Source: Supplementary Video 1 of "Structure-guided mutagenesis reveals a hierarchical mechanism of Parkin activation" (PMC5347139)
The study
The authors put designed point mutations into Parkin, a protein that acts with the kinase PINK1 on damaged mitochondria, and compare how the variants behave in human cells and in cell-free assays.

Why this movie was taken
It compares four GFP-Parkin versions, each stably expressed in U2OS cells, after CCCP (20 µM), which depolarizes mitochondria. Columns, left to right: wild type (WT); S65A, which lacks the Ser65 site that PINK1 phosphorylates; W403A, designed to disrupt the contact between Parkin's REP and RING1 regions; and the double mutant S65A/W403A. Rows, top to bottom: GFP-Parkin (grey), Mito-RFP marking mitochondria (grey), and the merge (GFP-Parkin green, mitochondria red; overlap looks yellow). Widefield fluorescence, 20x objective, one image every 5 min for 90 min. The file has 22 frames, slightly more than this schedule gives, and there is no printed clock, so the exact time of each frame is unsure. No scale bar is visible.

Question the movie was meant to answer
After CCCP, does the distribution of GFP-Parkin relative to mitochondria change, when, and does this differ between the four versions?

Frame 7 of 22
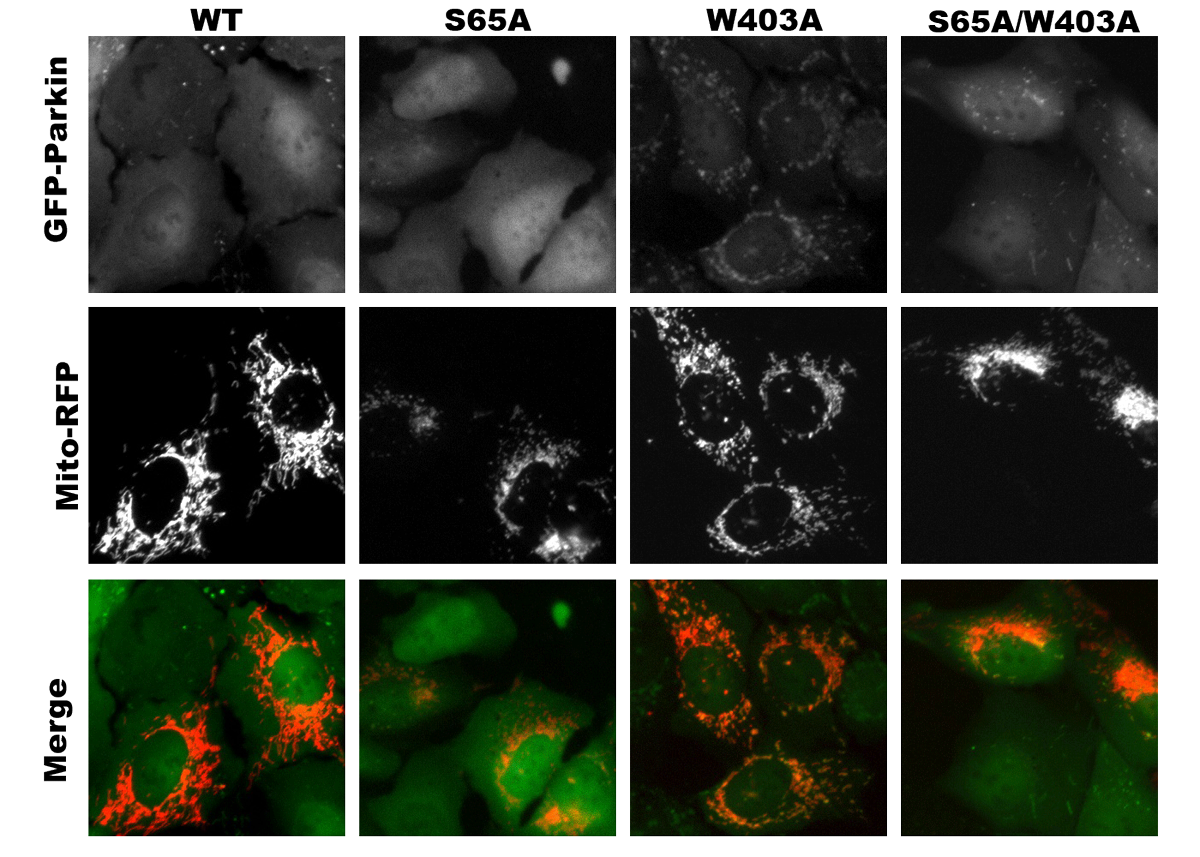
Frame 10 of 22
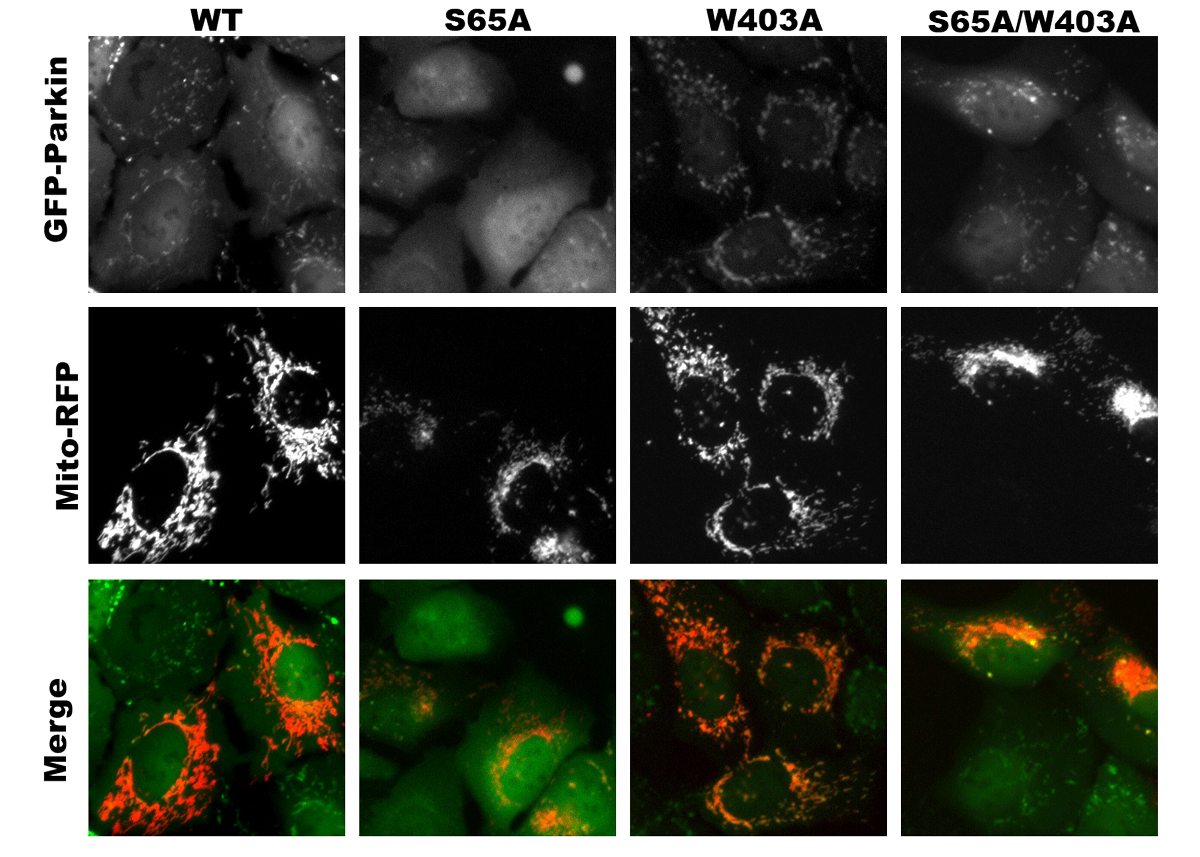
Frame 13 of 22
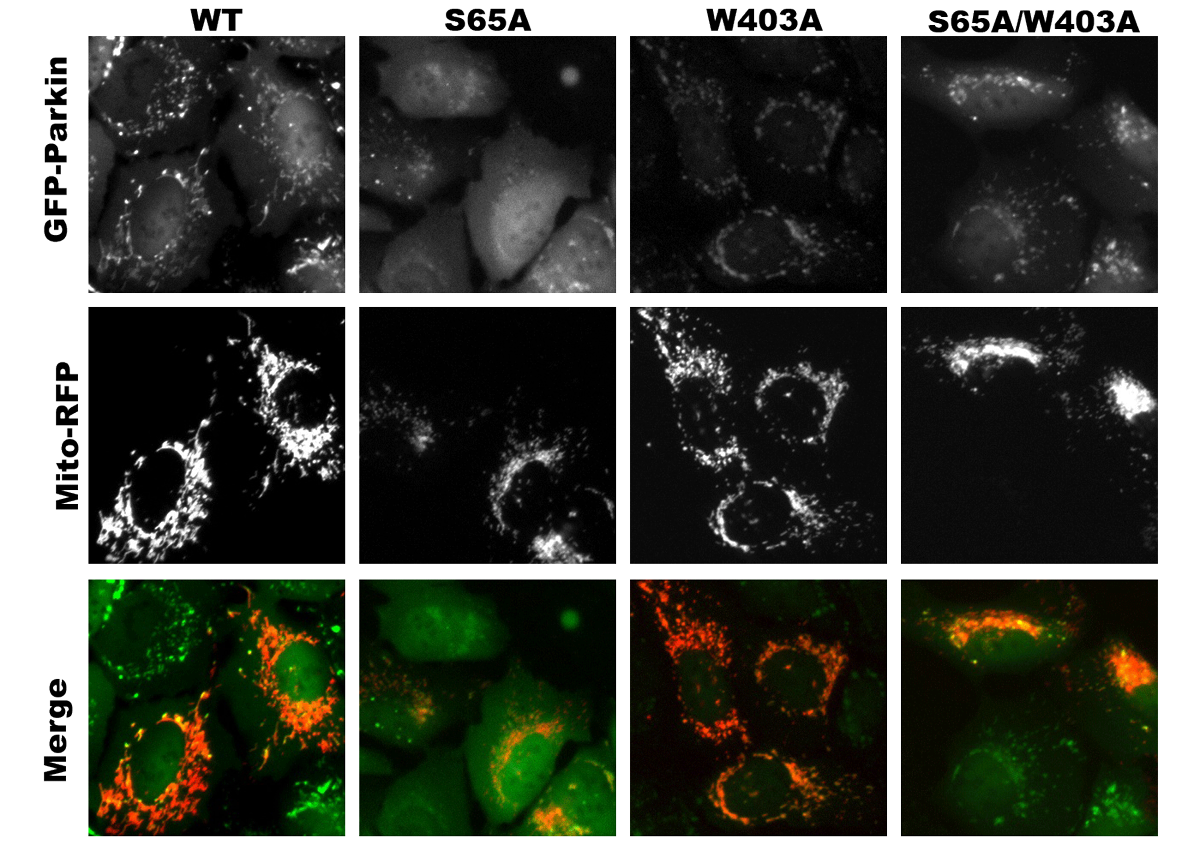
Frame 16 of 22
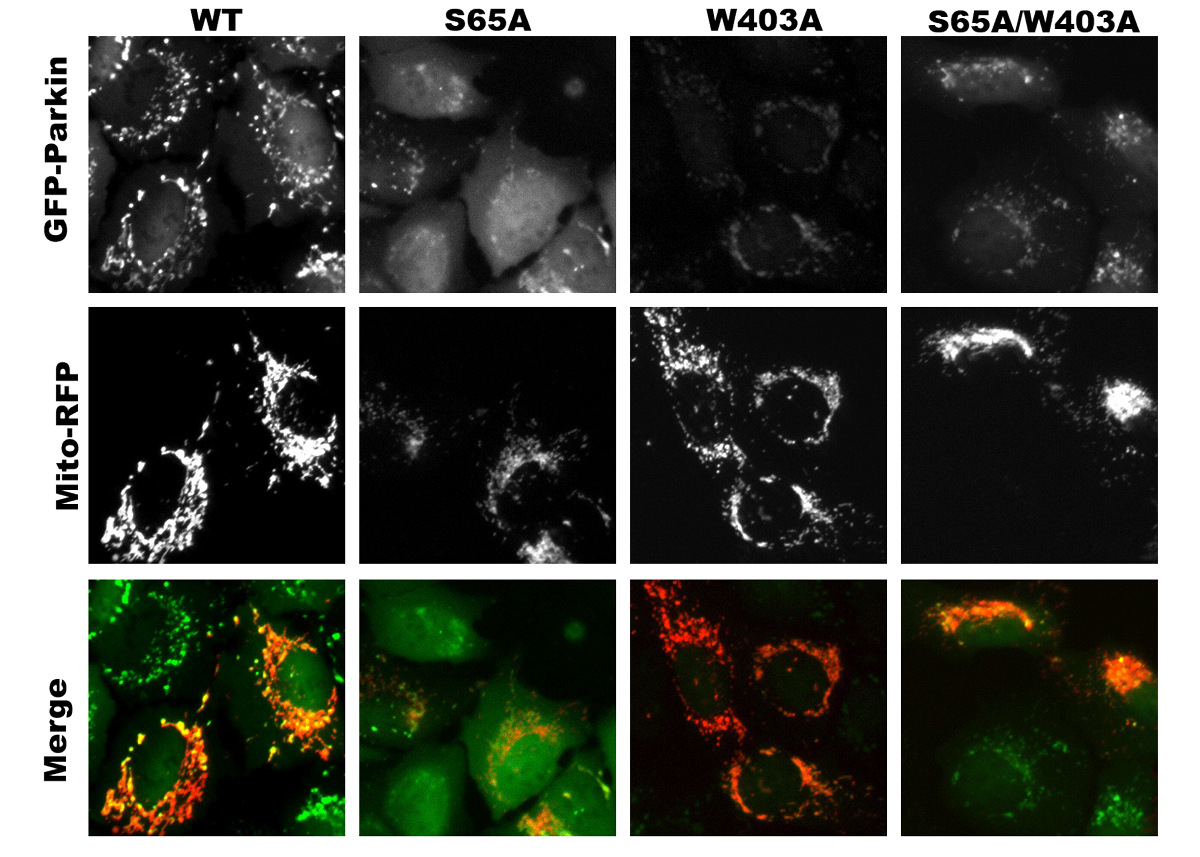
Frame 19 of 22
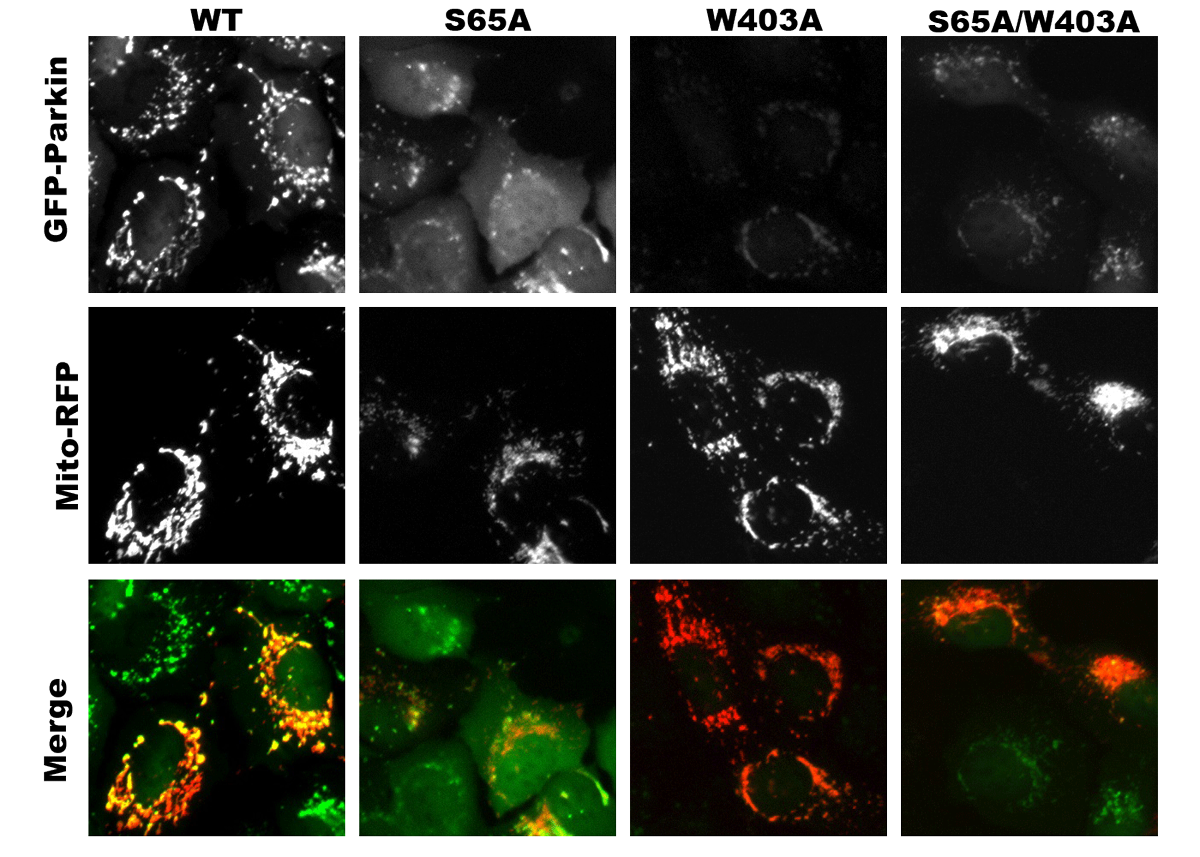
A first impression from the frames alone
GFP-Parkin disappears after recruitment in the order in which the lines recruited, while Mito-RFP persists. Seen: W403A GFP is about steady through frame 6, then deposits and soluble signal dim in place to about a quarter of the start. The double mutant follows later, WT slips late, and S65A keeps its signal. Inference: recruited or activated Parkin is turned over, so recruitment speed may trade off against Parkin lifetime. Alternatives are line-specific illumination, cells moving or going out of focus (double mutant), and quenching of pH-sensitive GFP in lysosomes. Quenching fits the persistent RFP but explains the dimming of soluble and nuclear GFP poorly. CCCP-induced Parkin loss is already known, so the new part is the ordering across variants.

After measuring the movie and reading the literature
W403A Parkin fades soon after reaching mitochondria
In one movie of cells with poisoned mitochondria, all seven measured cells carrying the activating W403A Parkin change lost a third to over half of their Parkin fluorescence within nine frames of its gathering on mitochondria, while all three whole normal-Parkin cells kept at least 87%; whether this is protein breakdown was not tested.

Parkin is held shut by contacts between its domains; W403A loosens the REP contact and lets it respond sooner to depolarized mitochondria. The first reader saw GFP-Parkin vanish in the order in which the lines recruited.

What could not be tested comes first. There is no blot, inhibitor, pH-insensitive tag, unstressed field or expression-matched WT, so breakdown of the protein is an inference.

The fading is real. In 3 of 3 W403A cells GFP is about steady for six frames, gathers on mitochondria, and falls to 11-30% of the start, depending on cell and offset. In 4 of 4 double-mutant cells it falls later, to 24-49%. Mito-RFP stays near its start. The delayed start, fixed exposure, steady RFP sharpness and stable background argue against bleaching, defocus and rescaling.

The ordering is only part of it. Nine frames after each cell's own onset, 7 of 7 W403A and double-mutant cells keep 0.39-0.67, while 3 of 3 whole WT cells keep 0.90-1.03. The separation survives other thresholds, offsets and assumed display gammas. Arrival order alone does not explain why WT is spared.

Several results cut the other way. A WT piece at the field edge fell to 0.69. S65A-L, without W403A, fell to 0.76 twelve frames after onset. Retained GFP tracks starting brightness (rho 0.73) about as well as onset (0.76), and W403A cells are the dimmest shown. In Fig. 1b, brighter W403A cells stay bright to 60 min and only dim F146A cells fade. WT nuclei also empty as Parkin moves to mitochondria, so nuclear dimming does not exclude quenching of GFP in lysosomes, and W403A mitophagy is already raised at 1 h.

Other panels agree by eye: W403A and F146A dim by 70 min while N273K, also early, brightens; S65A/W403A dims from 60 to 90 min; H302A/W403A does not.

CCCP-driven Parkin loss is known, needs phospho-ubiquitin binding and is proteasomal (PMC6690910). W403A was not degraded faster in cycloheximide (PMC10027901). The source paper set puncta intensity aside. What remains new is faster fading after recruitment in two W403A lines, from one field each.

The deciding test is onset-aligned GFP in many expression-matched cells of WT, N273K, W403A and W403A/C431S, with and without proteasome and lysosome inhibitors, plus blots of unilluminated cells.

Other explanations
1) Recruitment timing alone. For: between-line order and pooled rho 0.76. Against: 7 of 7 vs 3 of 3 separation at matched time after onset; N273K stays bright; no within-line trend in the expected direction (n too small). About 0.2.
2) Expression level: a fixed capacity for removal empties dim cells first. For: rho 0.73 with brightness, Fig. 1b F146A and W403A. Against: DM cells shown at 29-47 grey levels overlap WT A/B at 39-43 and S65A-L at 35, yet lose more; column scaling is unknown. About 0.25 as main reason for the line difference.
3) GFP quenching in acid compartments. For: W403A mitophagy about 20% of cells at 1 h vs 8% in WT (Supp. Fig. 7b); RFP survives. Nuclear dimming does not exclude it, because WT nuclei also empty by redistribution. Against: mitophagy counts at 1 h are low for a loss of 70% or more in every W403A cell. About 0.15.
4) Bleaching or illumination. Against: flat then falling W403A, fixed 100 ms exposure, S65A nucleus 0.95. About 0.05.
5) Focus, movement, display. RFP sharpness steady; gamma tests keep the separation. Movement affects late DM values. About 0.05.
Items 1-3 are not mutually exclusive.

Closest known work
Nearest: PMC6690910 (opened). Same: CCCP reduces Parkin, blocked by epoxomicin, needing phospho-ubiquitin binding; S65A did not protect against L-DOPA-induced loss; cis autoubiquitination judged unnecessary. Differs: PC12 blots at 10-24 h, no W403 or F146 mutants found, no timing against recruitment. What is left as new: faster fading per time after recruitment in two W403A lines, in single living cells, within about 1 h.
PMC10027901 (opened): W403A and other activating mutants in U2OS express similarly, no accelerated degradation in cycloheximide; CCCP is not mentioned in that passage. It is a counter-result for simple instability of W403A.
PMC5347139 (source, opened): recruitment only.
PMC11864704 (opened): proteasome steps in Parkin mitophagy; no variant comparison in passages found.
Not opened: PMC10219150, PMC4609183, PMC8808264 (abstracts only). The earlier report of Parkin autoubiquitination and loss cited as ref. 40 in PMC6690910 was not found by search.

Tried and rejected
Bleaching, focus drift, rescaling, saturation and display gamma as the cause. Recruitment order as a sufficient cause. Withdrawn from my first version: that nuclear dimming excludes quenching (WT nuclei dim too), and that Fig. 1b simply repeats the loss (W403A there does not). S65A 'BL' dropped for a local jump; DM nucleus E dropped at f22; WT background boxes not used because cells entered them. Field-edge regions are reported but not counted as whole cells. Figure panels judged by eye, not measured. Eight searches, titles and abstracts only, gave no report of W403A-specific loss after CCCP.

